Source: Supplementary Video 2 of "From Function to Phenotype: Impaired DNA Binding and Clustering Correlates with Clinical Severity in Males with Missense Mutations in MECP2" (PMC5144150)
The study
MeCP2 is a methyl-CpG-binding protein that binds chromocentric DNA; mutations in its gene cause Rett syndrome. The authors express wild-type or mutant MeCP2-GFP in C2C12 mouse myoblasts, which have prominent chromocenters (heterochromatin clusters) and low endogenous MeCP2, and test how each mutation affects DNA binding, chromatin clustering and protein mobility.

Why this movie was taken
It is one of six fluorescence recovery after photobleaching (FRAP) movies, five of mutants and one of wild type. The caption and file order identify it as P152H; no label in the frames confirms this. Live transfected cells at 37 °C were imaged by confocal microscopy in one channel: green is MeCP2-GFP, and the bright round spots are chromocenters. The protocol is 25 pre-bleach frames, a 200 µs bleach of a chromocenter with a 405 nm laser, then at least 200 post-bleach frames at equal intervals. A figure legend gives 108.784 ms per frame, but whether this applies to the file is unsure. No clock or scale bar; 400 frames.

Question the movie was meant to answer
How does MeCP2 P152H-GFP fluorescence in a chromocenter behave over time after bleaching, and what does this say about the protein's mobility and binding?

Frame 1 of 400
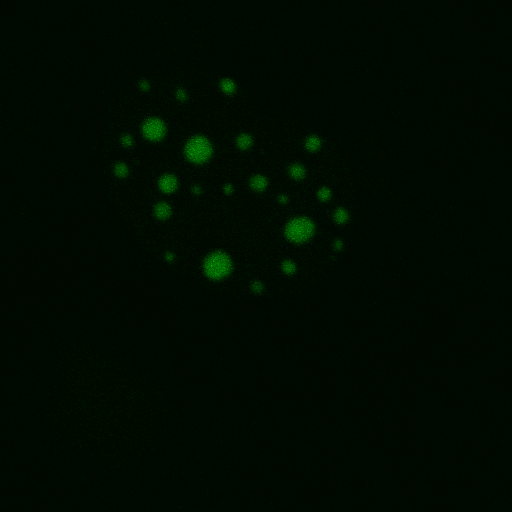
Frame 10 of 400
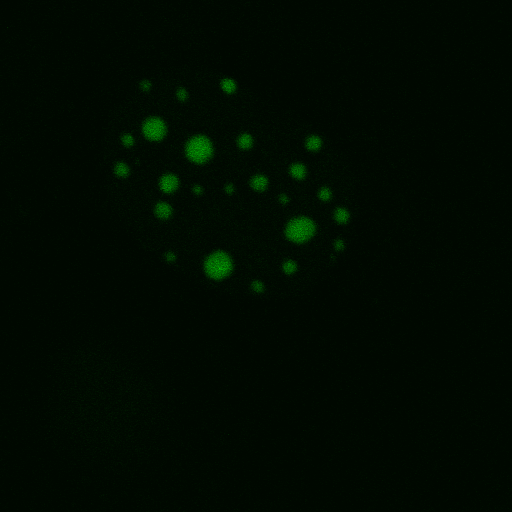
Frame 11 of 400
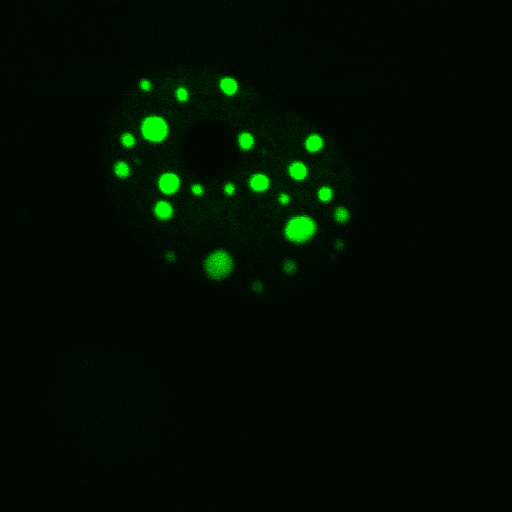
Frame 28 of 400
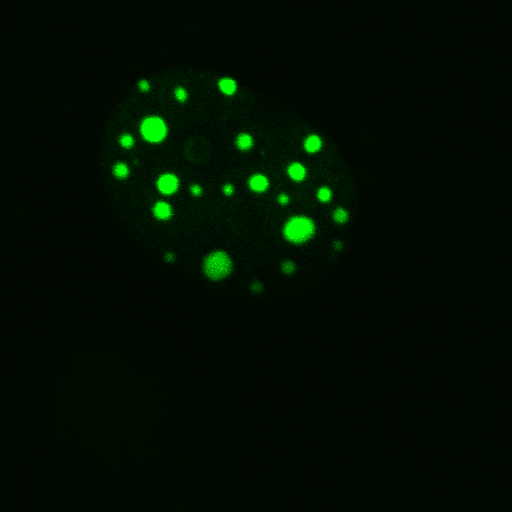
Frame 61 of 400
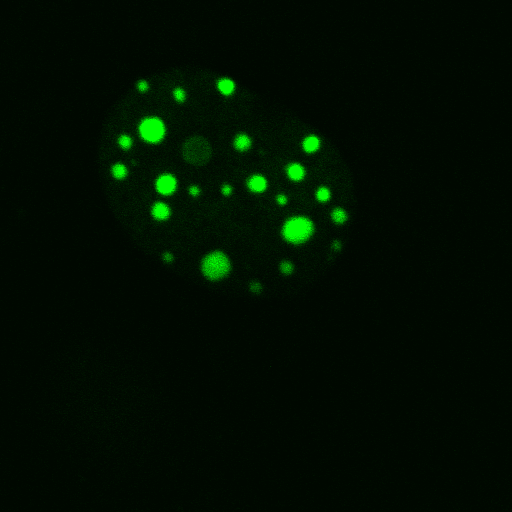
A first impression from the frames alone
The bleach pulse darkens its target but brightens MeCP2-GFP several-fold in the surrounding half of the nucleus. Seen: within one frame, small chromocenters around the target become about five to six times brighter and the far ones gain only about 1.2 to 1.7 times (my notes). The background and a faint neighbouring cell do not brighten. Clusters cannot gain that much protein in one frame, and a display change would not be spatially graded. Inference: weaker stray 405 nm light switched dim GFP to a bright state, while the full dose at the target destroyed it. If so, most GFP near the target was dim before the pulse, perhaps driven there by earlier blue imaging light, and the pre-bleach level is not a safe FRAP reference. The wild-type movie shows a similar halo, so this is probably not specific to the mutant.

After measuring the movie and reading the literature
Violet bleaching flash switches on nearby GFP
In one cell, the violet flash meant to erase the tag at one spot in the nucleus also left the tag about four to seven times brighter over a wide surrounding disc (a second cell showed a similar disc), probably because violet light switches this kind of GFP on, although no experiment here tests that cause.

The tests that would prove the cause (fixed cells, a violet dose series, another tag, raw metadata) cannot be run on these files. What follows separates what is seen from what is inferred.

Seen: between frames 10 and 11 the targeted chromocenter goes dark and its surroundings brighten. Without saturated pixels, 16 of 23 other chromocenters gain 4.1-7.0x, two near the edge gain 2.5 and 3.4x, and five far ones gain 1.1-1.7x. Nucleoplasm gains up to 5.4x. Background and a second faint cell do not change, so this is not a display step.

The shape needs correcting. It is a flat disc about 140 pixels in radius, displaced about 55-60 pixels from the target, rather than a gradient around it. Wild type shows a similar disc (R2 0.95). P152A, T158M and P152R have weak patches, and R111G none. So a strong halo is found in 2 of 6 movies, one of them wild type, and cannot be a mutant-only effect. A stray or defocused violet footprint is inferred.

The first reader proposed that blue imaging had driven GFP dark and violet light revived it. In P152H and wild type the signal instead rises before the flash, by about 0.4% per frame, and the gain shows no net return under continued blue imaging: P152H nucleoplasm is 2.4 before, 7.6 at the flash and 7.7 at the end. But some evidence favours that reading: totals fall from frame 11 to 12 in 6 of 6 movies and from frame 1 to 2 in several, and three movies drift down before the flash. A minor reversible component is likely. The correlation of pre-flash slope with halo size (0.94, n=6) is post hoc and confounded with nuclear brightness.

A simpler main cause is available. The tag comes from pcDNA3.1 CT-GFP-TOPO. From established knowledge, unverified here, that is Cycle 3 GFP with the wild-type chromophore. Wild-type GFP absorbs mainly near 395 nm, and such light makes it about three times brighter under blue excitation. The gain here is larger than that. I put this at about 0.7, with reversible switching as main cause at 0.2.

In this movie the target ends at 1.34 of its pre-flash level, or 0.48 corrected for the nuclear total; the paper reports about 0.56. Pre-flash brightness is therefore an unsafe reference in this cell. A bias in the published averages is untested.

The passages read do not mention the effect, though Figure 4A hints at it for P152R and T158M. GFP switching in FRAP is known. This is a new instance of known photochemistry, not MeCP2 biology.

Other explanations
1. Reversible off-switching by 488 nm and recovery by 405 nm (first reader's version): about 0.2 as the main cause of the strong halos; probably a real minor component. For: known in GFP variants; one-frame excess at frames 1 and 11. Against as main cause: pre-flash rise in the two strongest movies and no net relaxation under renewed blue imaging. An earlier steady state of dim molecules is not strictly excluded.
2. Gain, laser or export change: under 0.02. Against: background and second cell unchanged, patch localised. Metadata not available.
3. MeCP2 movement or damage response: under 0.02. Against: nuclear total triples in one frame, nucleoplasm and spots rise together.
4. Autofluorescence or another violet photoproduct: about 0.05. Against: the gain follows GFP structures; not tested spectrally.
5. Focus change: under 0.02 for the jump. A focus or drift event near frames 100-150 clouds late values.

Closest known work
Nearest: PMC6828978 (opened), which states that wtGFP photoactivates ~3-fold with ~400 nm light. Same photochemistry; differs in being deliberate and not a FRAP by-product. 
PMC4169462 (opened): GFP photoswitching distorts FRAP. Same warning; differs in concerning transient dark states.
PMC5987426 (opened): 405 nm restores a circularly permuted GFP dimmed by 470 nm; reversible, so closer to rival 1.
PMC3473056, PMC2868801 (opened): wtGFP spectra, Ser65 and GFPuv mutations; no FRAP.
PMC9576700 (opened): later MeCP2-GFP FRAP in C2C12 with a 1000 us 405 nm bleach; no halo in the passages read.
PMC9510713: search result only, not opened.
Left as new: only the unremarked instance, a large persistent, displaced disc around a 405 nm FRAP target in these MeCP2-GFP movies.

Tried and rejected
Smooth gradient from the target: disc or edge fits better. Row-wise shutter step: weaker in P152H (0.85 against 0.93), WT patch is a disc. First segmentation lumped the nucleus, redone. Internal gradient of two disc-edge spots: one (y265) shows a slope at frame 11 that later flattens, the other (y230) is saturated; not relied on. Second-cell brightening (1.63 to about 2.5) as proof of 488 nm activation: only +4% before frame 60, the rest coincides with the focus event; dropped. Half-lives not estimated (saturation, unknown frame time). No paper found confirming the vector's GFP as Cycle 3.

